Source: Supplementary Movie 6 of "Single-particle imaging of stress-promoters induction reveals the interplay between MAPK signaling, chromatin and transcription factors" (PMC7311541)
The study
The authors film living budding yeast (Saccharomyces cerevisiae) during hyper-osmotic stress, following the stress kinase Hog1 and transcription from stress-response promoters in single cells.

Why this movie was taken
It is one of three flow-channel experiments (step, pulse, ramp) in which salt is varied over time; this is the ramp: 0.2 M NaCl first, then a slow rise to 0.6 M over the next 20 min. Cells carry the STL1 promoter driving RNA with PP7 stem-loops. Four panels, left to right: PP7-GFP, maximum projection of a Z-stack (a bright focus marks an active transcription site); Hog1-mCherry, showing where Hog1 is; most likely the nuclear histone tag Hta2-tdiRFP (far-red; the available description is cut off here); a colour merge, apparently green and red. Background fluorescence in the leftmost panel reports the medium: brighter means less NaCl. The printed clock, apparently in minutes, runs from +00 to +34; 119 frames. No scale bar is visible.

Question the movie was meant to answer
Under this salt ramp, how do Hog1 localisation and STL1 transcription sites behave over time in individual cells?

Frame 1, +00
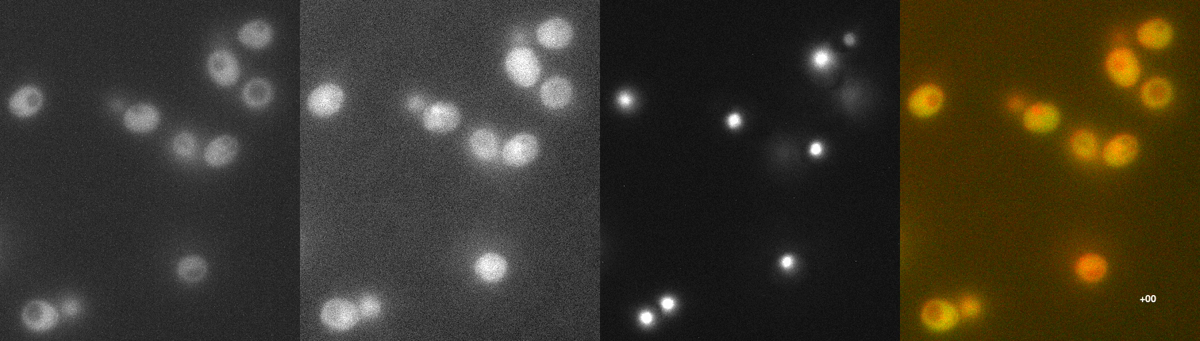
These budding yeast survive rising external salt through the HOG pathway. In general, salt draws water out of the cell, membrane osmosensors activate a kinase cascade, and doubly phosphorylated Hog1 accumulates in the nucleus. There it works with transcription factors and chromatin remodellers to switch on genes such as STL1, a glycerol importer. As glycerol builds up and turgor recovers, Hog1 is inactivated and leaves the nucleus. PP7-GFP binds the stem-loops of nascent STL1 reporter RNA, so many transcripts made at one locus appear as a nuclear focus. The ramp asks whether continually rising salt keeps Hog1 nuclear and STL1 active, or whether adaptation keeps pace.

At +00 the cells look unstimulated. Hog1-mCherry fills them fairly evenly, without clear enrichment over the compact nuclei marked by the probable histone tag, as expected when little Hog1 is active. PP7-GFP is diffuse, with no bright transcription focus in any cell; the rounded zones it avoids are probably mostly vacuoles. STL1 is therefore silent or below detection. One budded pair has a nucleus in each body, so that cell has probably divided its nucleus recently. Several faint, blurred nuclei lie out of focus, making Hog1 localisation harder to judge there. Medium fluorescence provides a baseline, but this frame alone cannot establish the salt level.

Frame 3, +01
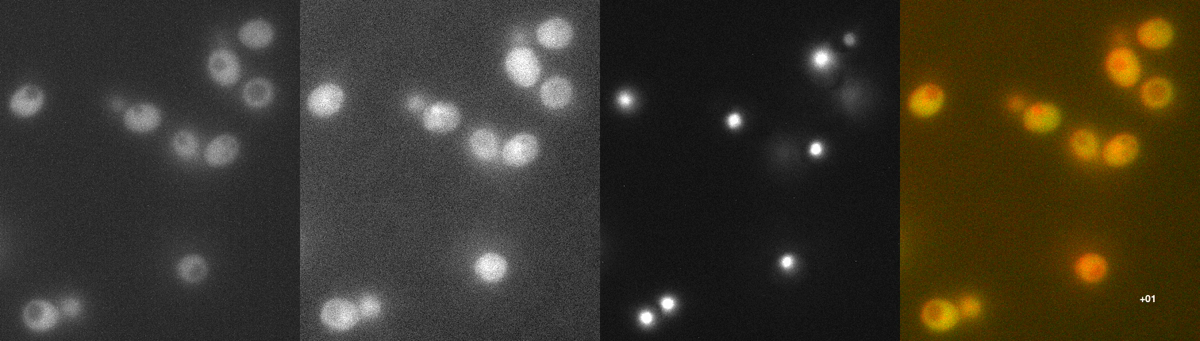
The cells show no sign of a stress response, and here PP7-GFP is the reporter that can tell: no cell gains a focus, so STL1 stays silent or below detection, and cell outlines show no clear shrinkage. Hog1 cannot be judged again yet. Its image is renewed only about every 50 s, against 17 s for PP7-GFP, so the Hog1-mCherry view is still that of +00. Medium fluorescence is steady, which suggests that the 0.2 M salt has not arrived. In other work, nuclear Hog1 peaks about 3 min after a 0.1 M NaCl step and 5 min after 0.4 M (PMC3835318), with STL1 transcription following some minutes after entry, so Hog1 should move first.

The PP7-poor zones shift slightly within a few cells, probably through ordinary vacuole movement. Hog1-mCherry is not equally depleted from these zones; in one budded cell, such a zone even looks relatively rich in it. This could reflect vacuolar autofluorescence or mCherry fragments, so nuclear Hog1 should be judged against the histone mark rather than from any bright patch.

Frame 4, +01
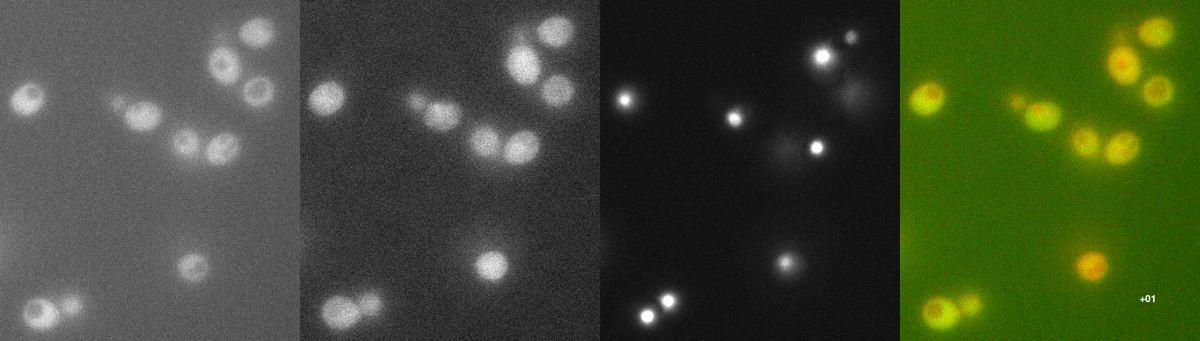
The cells' surroundings change before the cells do. Fluorescence in the medium roughly doubles across the whole field, so the flow channel is disturbed or briefly delivers a different solution. By the stated key, brighter medium means less salt, yet these cells looked unstressed beforehand, so a drop from high salt is unlikely. A passing transient as the inlets switch is more probable: the same study's pulse movie has an equally bright single-frame flash that leaves Hog1 unmoved. The earlier level therefore remains a fair no-salt baseline. The step and pulse movies also start near it, and in the pulse the medium returns to it when salt is washed out.

The HOG pathway shows no visible response. In this fresh image, Hog1-mCherry remains spread through the cells without enriching over histone-marked nuclei, and no STL1 focus appears. Cell outlines show no clear shrinkage, so there is no sign yet of strong water loss. The brighter PP7-GFP background comes from the medium, not from more reporter inside the cells.

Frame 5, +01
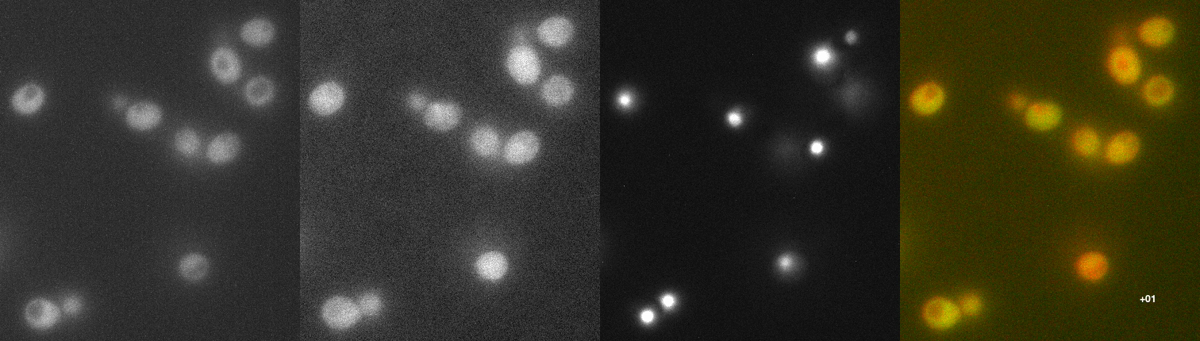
The cells are still in roughly the medium they started in. Medium fluorescence falls steeply across the whole field, but only back to its +00 level and not below it, so the brightening lasted a single image (about 17 s) and fits a switching transient. By the stated key there is no evidence yet that the 0.2 M salt has reached the cells.

STL1 stays silent: no PP7-GFP focus appears and shrinkage is not clear. PP7-GFP looks dimmer inside the cells, most likely because less medium light adds to it. Hog1 cannot report on this moment, since its image has not been renewed since the last one, in which Hog1-mCherry was spread through the cells. Once salt does arrive, Hog1 should be the first reporter to move, because relocating existing kinase needs no new RNA.

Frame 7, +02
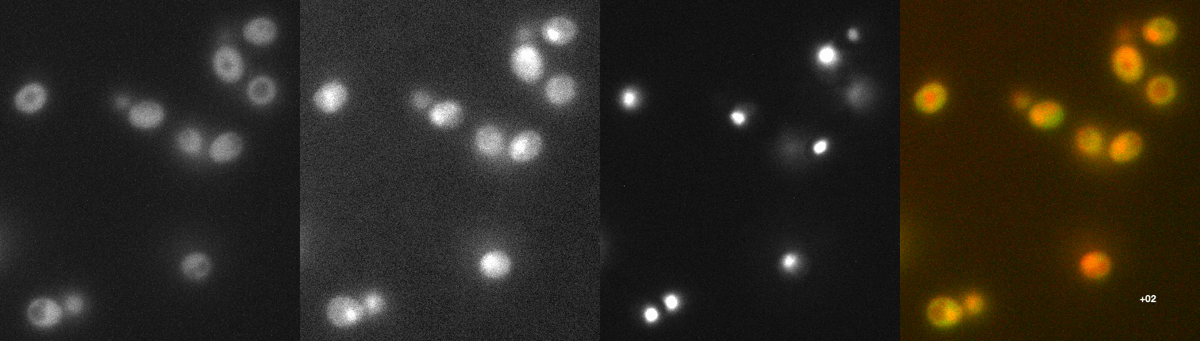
The HOG pathway has switched on. Hog1-mCherry now concentrates in a distinct patch in most cells whose nuclei are in focus, and the patches lie over the histone-marked nuclei, including both nuclei of the divided budded cell. The nuclear-to-cytoplasmic ratio rises from about 1.2 to 1.5. At the end of minute +01 the medium falls well below its starting level, to about the level that salt produces in the same study's pulse movie, so the 0.2 M salt has probably arrived. Hog1 images are about 50 s apart, and salt shows in the medium only some 20 to 35 s before this one, so import is fast. Such speed fits relocation of existing protein: from other work, Pbs2 phosphorylates Hog1 and import then outpaces export.

The near-synchrony suggests the cells met similar salt at the same time. Where the nucleus is blurred, the weaker patch probably reflects focus rather than a failure to respond.

PP7-GFP shows no STL1 focus yet. Hog1 has thus reached the nucleus before detectable transcription, leaving time for promoter binding, chromatin remodelling and polymerase loading. Cell outlines look roughly 5% smaller in area, probably from water loss, though blurred edges make this approximate.

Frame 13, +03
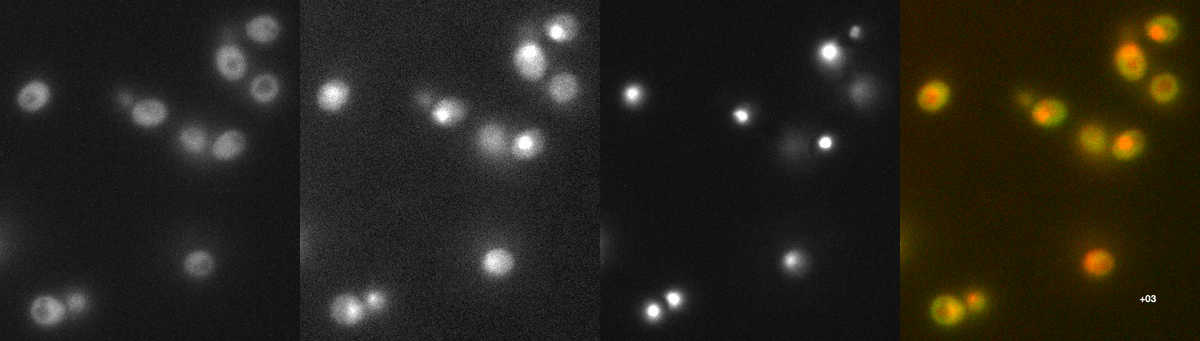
Hog1 is still building up in nuclei, so activated kinase continues to enter faster than it leaves. In several sharply focused cells Hog1-mCherry changes from a broad patch to a compact body over the histone-marked nucleus, while the surrounding cytoplasm dims relative to it. The mean nuclear-to-cytoplasmic ratio rises from about 1.5 to about 1.65. This favours redistribution of existing Hog1 rather than new synthesis. Most of the gain comes around the turn to minute +03. Cells differ: the topmost cell and the one beside the small bud keep gaining, while the lone lower cell keeps a broad Hog1 signal and the divided budded cell gains less. Some nuclei have blurred slightly, which would mute their contrast.

STL1 still shows no PP7-GFP focus. Strong nuclear Hog1 is therefore not immediately followed by detectable transcription, probably because promoter opening and transcript accumulation take time. Cell outlines stay about 7% smaller than at the start, as expected while turgor is low; in the same study's step movie cells shrink by a similar amount after salt. The vacuole-like zones remain dark.

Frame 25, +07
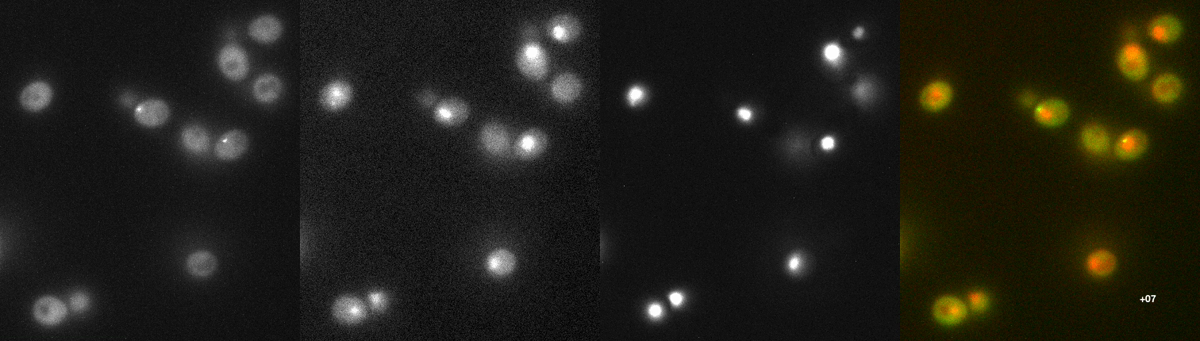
STL1 transcription has now started, but in only two of the cells. A PP7-GFP focus appears around +06 in the cell beside the small blurred bud. A second follows shortly afterwards in the sharply focused cell of the touching pair, and both persist at +07. Each focus lies at or near the edge of the histone-marked nucleus, as expected for many nascent RNAs held at one locus. Transcription therefore becomes detectable about four minutes after Hog1 entry, a lag that probably covers promoter binding, nucleosome removal and RNA build-up.

Hog1 is more concentrated in nuclei than before: the mean nuclear-to-cytoplasmic ratio has climbed to nearly 1.9. The Hog1 channel dims overall, which probably reflects bleaching and does not mean that kinase has left. Other cells with clear nuclear Hog1 show no focus, so Hog1 entry is not sufficient for detectable STL1 activity by now; chromatin may set the promoter's threshold, although a weak focus could be missed.

Medium fluorescence drifts slowly downward, by more than in the same study's step movie at this stage, so the salt ramp has probably begun and would help keep Hog1 nuclear. A brief brightening of the medium near +06 has no visible effect on Hog1.

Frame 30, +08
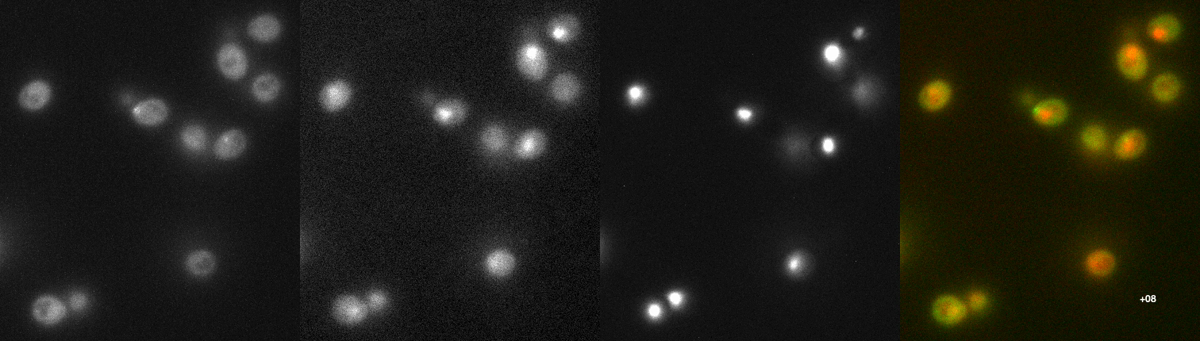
Hog1 nuclear enrichment looks softer in the single Hog1 image taken since the last note. Hog1-mCherry is more even between nucleus and cytoplasm in the lone lower cell, the divided budded cell and the isolated cell at the far side, while the topmost cell and the cell beside the small bud keep strong patches; the mean ratio slips from about 1.9 to 1.7. In other work, glycerol build-up restores turgor and lets phosphatases win over Pbs2, so this could be early adaptation. One image cannot show it, however, and a small focus shift shared by several cells would look the same. Medium fluorescence stays low, so salt has not been withdrawn.

STL1 transcription stays confined to the same two cells. Their PP7-GFP foci repeatedly dim and recover, and both are weaker at +08 though still visible. Because small locus movements or focus could cause such flicker, this is not yet evidence of promoter shut-off.

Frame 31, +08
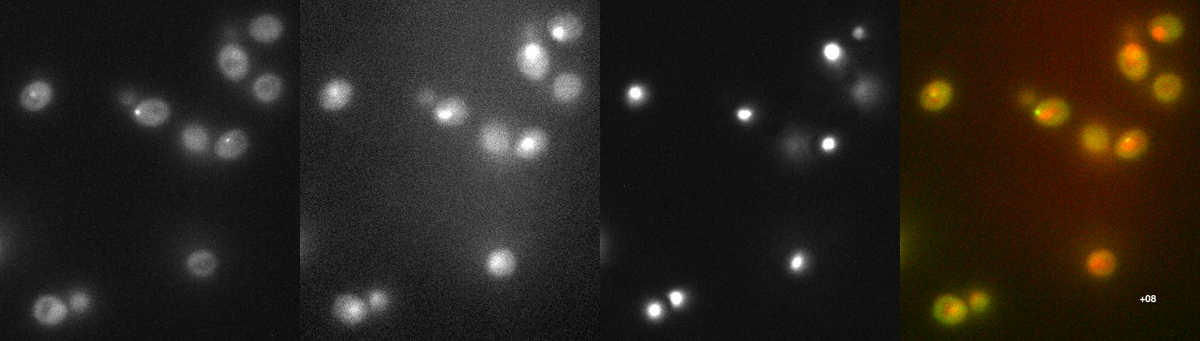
STL1 transcription continues while Hog1 stays nuclear, and it has probably spread to a third cell. The PP7-GFP focus beside the small bud brightens, and so does the one in the touching pair. Their earlier dimming was therefore not lasting promoter shut-off; bursts of initiation or locus movement through focus could explain it. A smaller focus now stands out over the nucleus of the isolated cell at the far side, where nuclear Hog1-mCherry is only moderate. If it persists, this late start suggests that the promoter opened slowly after Hog1 entry, or that modest nuclear Hog1 is enough.

A fresh Hog1 image shows patches again over both nuclei of the divided cell, and the topmost cell, its oval neighbour and the two cells with established foci remain enriched. The softer look about 50 s earlier was therefore at least partly a fluctuation, probably of focus, which weakens the case for early adaptation. The Hog1 channel brightens both inside and outside cells, so this added background is not new Hog1 or renewed import. Medium fluorescence in the PP7 channel stays low and steady over this one step.

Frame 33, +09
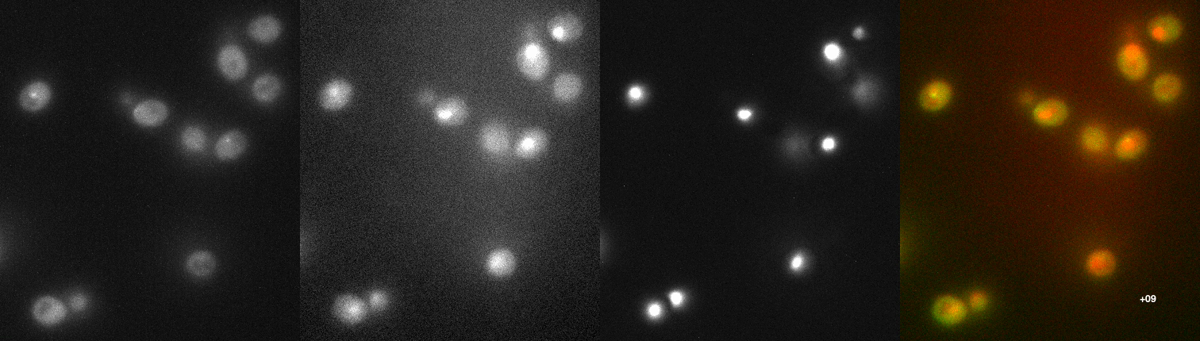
STL1 transcription now runs out of step between cells. The cell beside the small bud loses its PP7-GFP focus between one image and the next: the spot becomes indistinguishable from the diffuse signal within about 17 s. The focus in the touching pair holds, then dims but remains visible. The isolated cell at the far side keeps its focus, which briefly brightens to about twice its first strength, so this third cell is now more securely a late responder. A weak spot also flashes in the mother of the divided cell at the start of minute +09, too briefly to count as a lasting site.

Hog1 cannot be compared with these changes, because its image has not been renewed since +08; in that image the cell that lost its focus had a clear nuclear patch. The loss is abrupt for a locus carrying many nascent RNAs, which would need time to finish and disperse. Movement of the locus, or of the focal plane, is therefore as likely as a pause in initiation. Because this focus has returned before, permanent shut-off is unproven. Medium fluorescence stays low and gives no sign that salt has been withdrawn.

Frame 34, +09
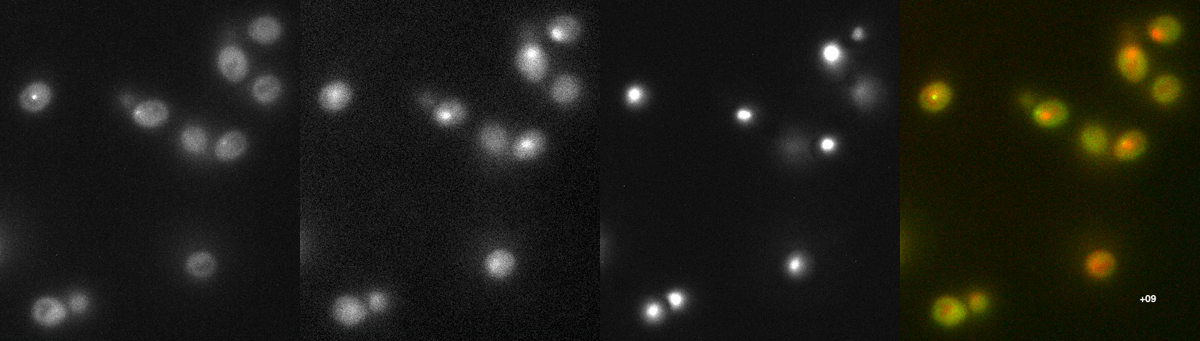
STL1 transcription is now strongest in the late responder. In the isolated cell at the far side, the PP7-GFP focus sharpens and brightens over the histone-marked nucleus although Hog1-mCherry is only moderately enriched there. More polymerases are probably on the reporter gene at once, which suggests that an opened promoter can fire without the strongest Hog1 enrichment. Movement of the locus through focus should matter less in a Z-projection, but could contribute.

The cell beside the small bud regains a small focus at its nuclear edge about 17 s after losing it, so that loss was a flicker and not an end to transcription. The focus in the touching pair is fainter than at its peak but still discernible. Both cells keep nuclear Hog1, as do the topmost and oval cells, some of them without a focus, so Hog1 localisation again fails to predict the strength of transcription.

The Hog1 channel's added background disappears, dimming cells and surroundings together, so this is not Hog1 loss or a burst of export. PP7-channel medium fluorescence is slightly lower than a minute ago, consistent with salt still creeping up.

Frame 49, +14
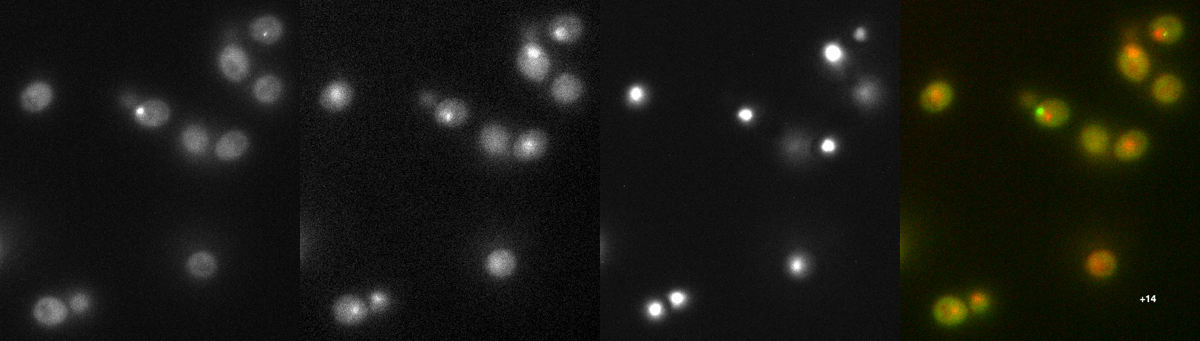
STL1 transcription passes from cell to cell while Hog1 stays nuclear. In the cell beside the small bud, the PP7-GFP focus persists at the bud-facing nuclear edge, fluctuates, weakens near +13, then becomes the brightest in the field. The late responder does the opposite, dimming, flaring once near +11 and losing its focus by +12. The focus in the touching pair fades away over +10 to +12. The mother of the divided cell shows a weak focus near +11 to +12, its second brief flash, so a fifth cell can fire. The topmost cell, which had kept nuclear Hog1 without a visible focus, gains a faint one at about +12 that is clear from +13. Such switching fits promoters opening at different times, although flicker from image to image may be partly focus.

Hog1-mCherry is as strongly nuclear as at any time so far: the mean ratio is about 2.0 at +12 and 1.9 at +14, including moderate patches in the late responder and the divided cell. The dips in between occur in several cells at once, which suggests focus. Medium fluorescence declines steadily through these minutes, so salt is probably still rising, and a slow rise would keep renewing the stress that glycerol is relieving. In other work, Hog1 cannot adapt perfectly to a salt ramp (PMC2831999).

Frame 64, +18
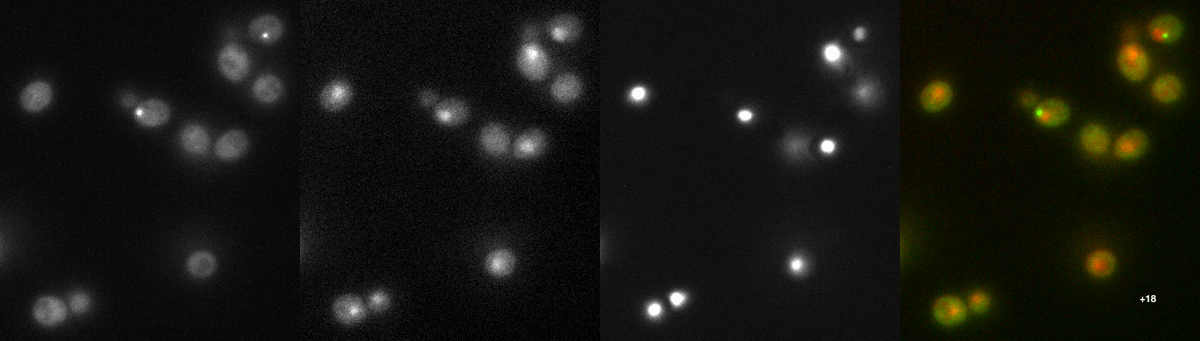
STL1 transcription continues mainly in two cells, which are not synchronised over minutes. In the cell beside the small bud, the PP7-GFP focus stays strong to about +15, nearly disappears around +16, recovers strongly during +17 and stays bright at +18. The topmost cell's focus strengthens as its neighbour's fades and holds for about two minutes, drops to a faint spot from late +17, and is back at +18. The late responder shows only faint flashes near +14 to +15. Recovery at the same nuclear-edge site suggests promoters that remain competent between rounds of polymerase initiation, although locus movement or focus could cause the shortest gaps.

Hog1-mCherry remains nuclear in the topmost, oval, bud-bearing and sharply focused touching-pair cells, with a mean ratio of about 1.8 to 2.0, so there is neither a return to an even spread nor a second surge. In the same study's step movie, by contrast, Hog1 is back near its starting distribution by +17. Medium fluorescence keeps falling here, which by the stated key means that salt is still rising. A rise partly offset by adaptation would sustain this plateau, and with it continued firing. The touching-pair and oval cells keep Hog1 nuclear without a clear focus, so nuclear Hog1 still does not guarantee transcription.

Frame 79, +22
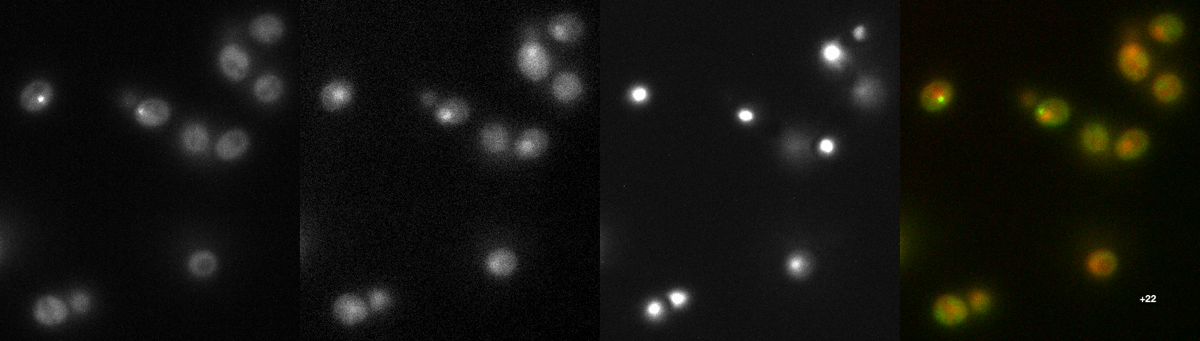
STL1 transcription restarts in the isolated late responder, which had shown only faint flashes since +12. Its PP7-GFP focus reappears around +19 over the histone-marked nucleus, strengthens by +20 and becomes the brightest in the field by +22. Polymerases are therefore probably initiating again at a promoter that stayed competent, or was reopened as salt rose. The other active cells move differently: beside the small bud, the focus stays strong into +20, then flickers at about half that strength, while the topmost cell fires briefly near +19 and again at +21, then loses its focus.

Hog1 nuclear enrichment changes little until about +20, then softens in the topmost, oval and lone lower cells. The sharply focused cell of the touching pair keeps a patch. Medium fluorescence, after falling steadily since the first salt arrived, levels off at about +21 to +22, so the ramp has probably reached its top some 20 min after it began. Adaptation would be expected to gain once salt stops rising, and the softening may be its first sign. The late responder's restart comes near the top of the ramp without a clear Hog1 surge, which again separates burst timing from bulk Hog1 localisation.

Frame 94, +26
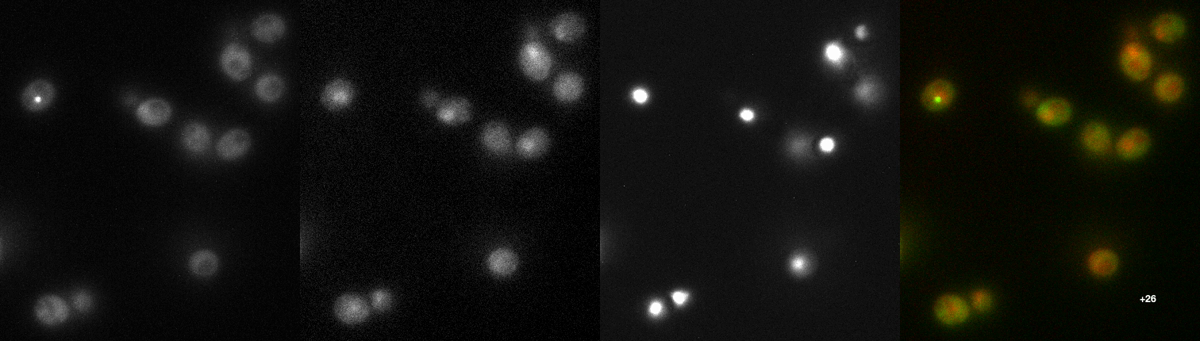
STL1 transcription narrows to one cell. The isolated late responder keeps a strong PP7-GFP focus at its nucleus throughout, now about seven minutes since this round began, so its promoter is probably still loading polymerases repeatedly. Beside the small bud, the focus flares three times, near +23, +24 and +25, then sinks to a faint spot by +26. The topmost cell fires one short burst near +23 and a weaker one at +24. Each flare is sharp in only one image, so locus movement or focus may shape them, but the fading beneath them is real. These losses could be pauses or the start of shut-off, since both foci have returned before.

Hog1 does not surge; it declines slowly. The topmost cell's enrichment drops the most, and patches soften slightly beside the bud and in the touching pair, though they remain discernible over compact histone marks. The oval cell still has a weak patch. Medium fluorescence now stays flat, so salt has probably stopped rising, and adaptation can catch up.

